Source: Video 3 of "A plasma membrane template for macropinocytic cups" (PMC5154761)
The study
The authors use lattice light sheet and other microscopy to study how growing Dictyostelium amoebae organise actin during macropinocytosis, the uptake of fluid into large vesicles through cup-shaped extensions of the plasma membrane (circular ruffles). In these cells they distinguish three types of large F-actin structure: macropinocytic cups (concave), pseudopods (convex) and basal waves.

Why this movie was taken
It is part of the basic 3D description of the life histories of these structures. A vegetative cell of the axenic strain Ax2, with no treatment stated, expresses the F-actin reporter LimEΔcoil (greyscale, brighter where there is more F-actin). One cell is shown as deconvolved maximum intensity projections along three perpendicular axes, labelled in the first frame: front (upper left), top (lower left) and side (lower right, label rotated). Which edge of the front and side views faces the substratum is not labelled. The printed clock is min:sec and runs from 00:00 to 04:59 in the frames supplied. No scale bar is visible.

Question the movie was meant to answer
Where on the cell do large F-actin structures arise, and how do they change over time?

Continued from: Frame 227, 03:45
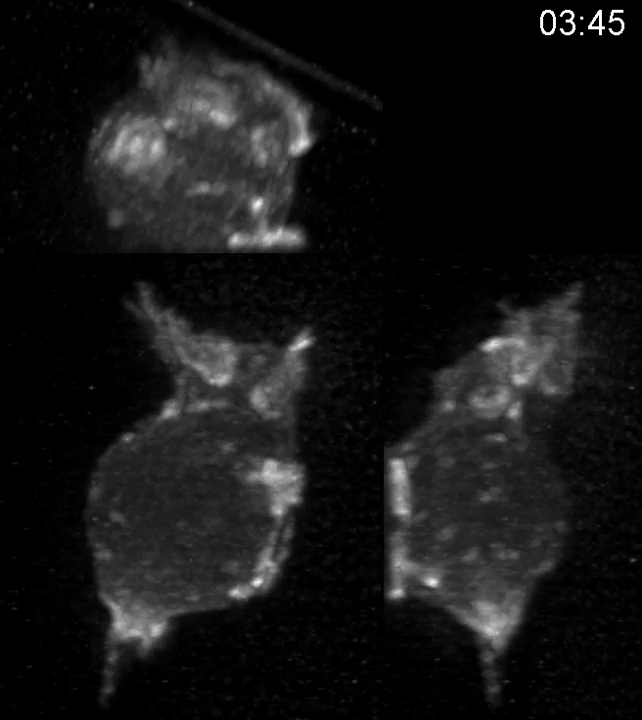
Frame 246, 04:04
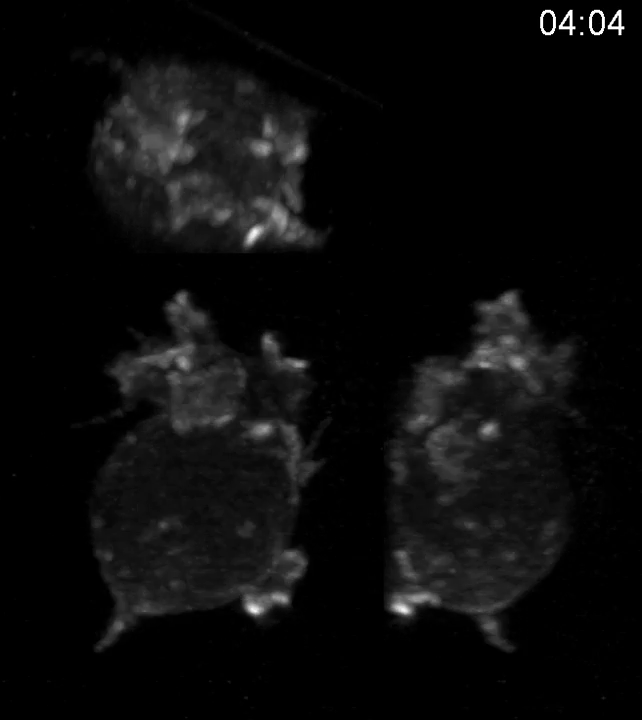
The cell disperses its basal actin layer within about 15 seconds and keeps or starts cup-like structures at localised sites nearby. Until about 03:51 the ragged patch spreads along the probable substratum, inward under the cell and outward as a flat foot with spikes; it then thins, leaving two fading prongs. The flank band dies back to its rear end, which condenses and curls into a small loop at the base by 04:04. The patch therefore behaves like a brief basal actin patch rather than a lasting wave, and the loop suggests that part of its edge can rise off the substratum. In other Ax2 cells, basal waves yield macropinosomes only if they escape up the side of the cell [PMC7614961].

Next to it, a compact spot on the flank appears by 03:55 and widens into a ring, then an incomplete arc, probably a nascent cup seen face-on as actin shifts to its rim.

In the tuft-derived basket, the small ring shrinks to a focus, weakening my macropinosome suggestion, while the neighbouring U-shaped wall closes its outline and expands; sealing is unproven. On the opposite flank, the stub drains into its thin process, which brightens briefly and shortens. The general darkening at 04:04 is probably display scaling, since the empty background dims too.

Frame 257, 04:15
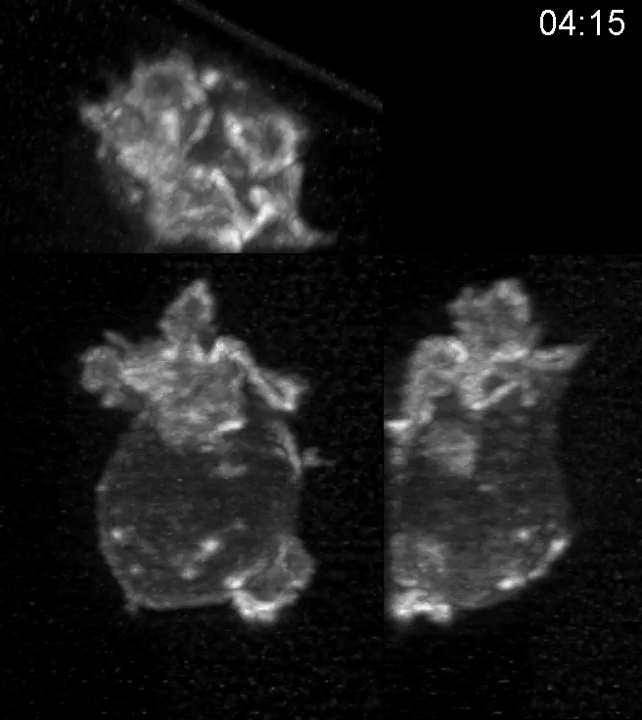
The cell is turning the isolated prongs of its forward crown into rimmed cups. The short side prong folds toward the central compartment and meets its wall by 04:13. A hollow, ringed outline appears in the front view at the same time, so the prong was probably one edge of a curved lip. The forward, fork-tipped prong broadens into a rimmed lobe, perhaps a smaller cup. On the opposite end, the small loop expands over a bright base against the probable substratum, favouring a growing cup.

The bright focus behind the crown flares by 04:06, breaks into several foci around a dim centre, then disperses by 04:15. It could be actin on an internal vesicle or a collapsing fold. The flank arc fills in and blurs, weakening my nascent-cup reading.

The thin process retracts completely by about 04:13, while separate foci gather on the rear cortex well above the base, without forming a wave. The overall brightening at 04:15 is display scaling, since background rises too.

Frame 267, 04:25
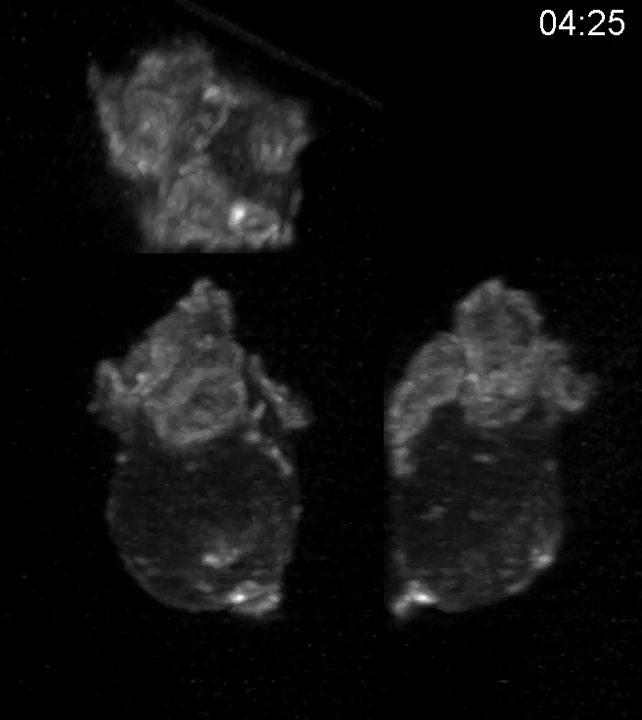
The cell is consolidating its crown into fewer, broader cup-like compartments while dismantling its peripheral structures. Between 04:18 and 04:22 the forward lobe widens at its base and fills the gap to its neighbour, turning separate prongs into one cone. Over the same seconds the folded walls behind it smooth into a rounded, rimmed oval face-on and a thick, curved lobe in profile, probably a cup expanding beside the cell body. Its lower end reaches down to the probable substratum, so the glass may limit it on that side and its opening remains uncertain.

The oblique arm beside it was a tilted, rimmed sheet, since it appears as a ring from the front. Its hollow blurs and it separates from the oval by 04:22, probably through disassembly.

The rear loop shrinks from 04:17, contradicting my growing-cup reading; its base condenses into a small ring by 04:23, then an uneven focus, so collapse and closure both fit. The flank patch disperses by 04:20. Cortical foci still turn over separately. The final overall dimming is display scaling.

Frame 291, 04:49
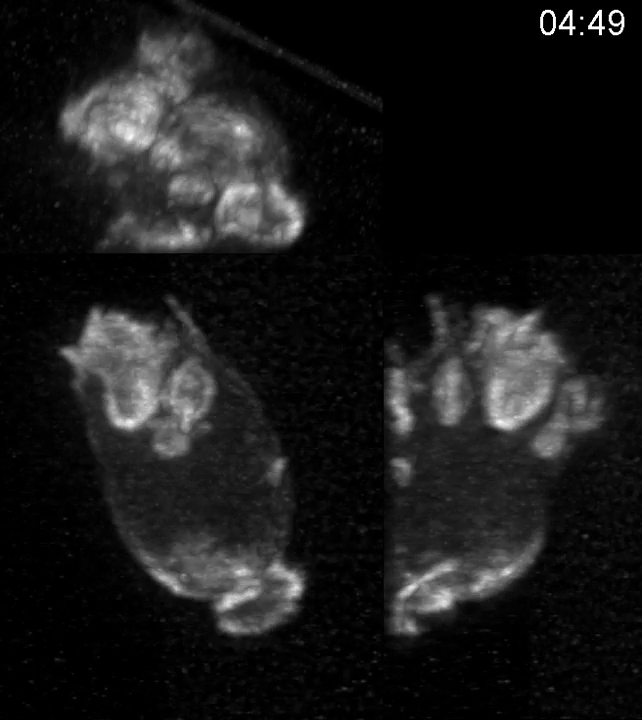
The cell splits its broad forward crown into separate, deeper cups and starts a second zone of assembly at its rear. The oblique sheet fades by about 04:33, and from 04:41 the crown separates. Its largest part becomes a basket with a smooth, rounded base and a ragged forward rim, as expected of a deep open cup. Weak cortex now runs alongside it, so it is probably recessed into the cell. The lowest part stays behind as a thin strip on the probable substratum.

Next to the basket, a smaller compartment sharpens into an oval around a dim centre, with a thin actin process leading forward from it by 04:45. It could be a macropinosome closing beneath its shrinking lips, though sealing is unproven.

At the rear, the focus I thought was collapsing or closing instead reopens at the base and grows into a bright, two-lobed cup. Neighbouring cortical foci merge into a band across the rear from about 04:41. The band runs up the rear wall, away from the substratum, so it is not a basal wave; a spreading ruffle base or cortical patch fits better.

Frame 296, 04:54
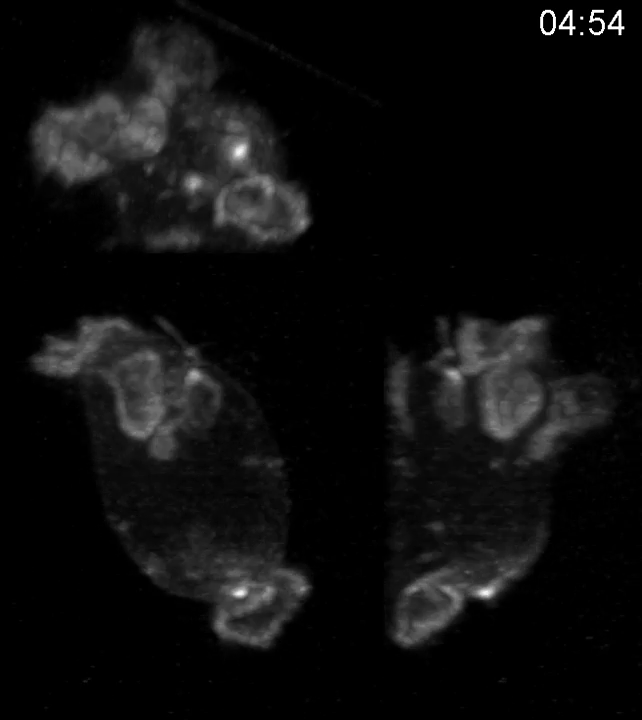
The cell appears to be closing its forward cups, with actin concentrating at their necks. The large basket divides into a recessed, rimmed oval and a flared lip that keeps extending outward. By 04:54 the side view shows a constriction between them, the strongest hint yet of a macropinosome pinching off below its rim, although LimEΔcoil cannot prove sealing. In other Ax2 cells, cups can close near the base as well as at the lip [PMC7614961].

The smaller compartment gains a beaded neck by 04:51, linking it to the thin process. A bright focus then forms at its forward tip while the rest of its coat dims relative to that focus. This fits actin gathering at a closing neck as the vesicle sheds its coat, but a fold collapsing there could look similar.

At the rear, the broad band breaks up within seconds and a dense focus remains beside the cup from about 04:52, so the band was a transient patch. The two-lobed cup becomes a smoother ring around a dim interior, still resting low on the cell. The overall dimming is display scaling, since the empty background fades too.

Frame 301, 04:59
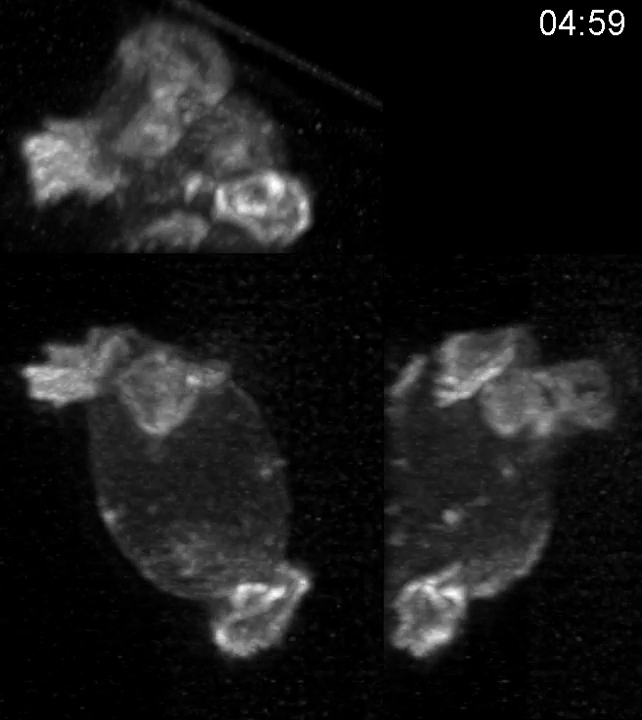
The cell separates its forward lip from the recessed compartment below it, as expected if a macropinosome is pinching off. From about 04:56 the lip moves outward and a dim gap opens in the front view, while the compartment widens and loses its crisp rim. However, the compartment now abuts a lobe higher on the cell, which is itself enlarging, so it may instead be merging with that lobe's folds; sealing remains unproven.

The smaller compartment loses its thin process by 04:56 and its outline by about 04:57, while its bright tip fades into a short stub. With no vesicle outline left, coat loss after closure and collapse fit equally well.

At the rear, the cup's walls thicken and fold inward, and the dense focus beside it disperses. The strip of actin left on the probable substratum below the forward cups curves into an arc, perhaps a small ruffle. Background rises too, so the overall brightening is display scaling.

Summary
A growing Dictyostelium cell drinks by polymerising actin beneath its membrane, which raises ruffles and cups whose rims may close around fluid; LimEΔcoil reports the F-actin only. In this cell a few sites carried most of the actin while the remaining cortex stayed thin and dotted with short-lived puncta. Opposed flank structures at 00:00 gave way to one large ruffle complex by 00:50, which became a deep cup. That cup lost its actin by about 01:28, while new sheets started at the cell's base from 01:14. A burst of cup building on both flanks (02:12 to 02:28) led to a broad sheet over the upper side by 02:55, which lost most of its actin by 03:24. A tuft-derived cup beside it broke up and regrew into the forward crown, which became separate cups by 04:49. A flat basal layer spread from 03:40 to 03:51, and a rear focus at the base enlarged into a cup, leaving activity at both ends at 04:59. Several structures may have become macropinosomes, but none was shown to seal.

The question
The movie answers it partly. The flat lower face of the front view is probably the substratum, as in the study's other movies with this layout. The clearest new large sites began there: the ruffles at 01:14, the flat layer at 03:40 and the rear loop by 04:04. Most other large structures came from existing ruffles or cups that extended, split or regrew, often higher on the flanks or forward end (02:12 to 02:28, 02:47 to 02:55, 04:41 to 04:49). A small patch on the upper surface (02:58 to 03:21) never became a cup. Structures widened into rimmed hollows and folded, split, narrowed or faded over seconds to about a minute. Most resembled cups or ruffles. No pseudopod was unambiguous, and the 03:40 layer was a basal patch without a clear travelling front. The upper limit of the imaged volume, the projections, the unlabelled substratum and the missing membrane or fluid marker prevent firm classification and proof of closure.

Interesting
1. The cell reuses apparent remnants: the tuft became a ringed cup by 02:16 and regrew after 03:26, and the rear focus reopened by 04:49. A signalling patch may outlast the actin, though chance reinitiation nearby is possible. Confidence is moderate. Imaging active Ras or PIP3 with LimEΔcoil would test this.

2. Lobes lose actin faster than they change shape (03:16 to 03:24, 03:35 to 03:38). Local disassembly probably precedes retraction or uptake. Confidence is moderate for the dimming, despite display scaling, but low for its outcome. A membrane marker with fluorescent dextran, at fixed display scaling, would separate sealing from collapse.

3. Basal actin may seed cups at the cell's margin: sheets that began at the base at 01:14 had raised rimmed walls by 01:40, and the basal band of 03:45 curled into a rear loop by 04:04. In other Ax2 cells, basal waves yield macropinosomes only if they escape up the side [PMC7614961]. Separate initiation nearby is the alternative. Confidence is moderate for the basal origin and low for the conversion. Following PIP3 with F-actin in 3D, with the coverslip labelled, would test this.

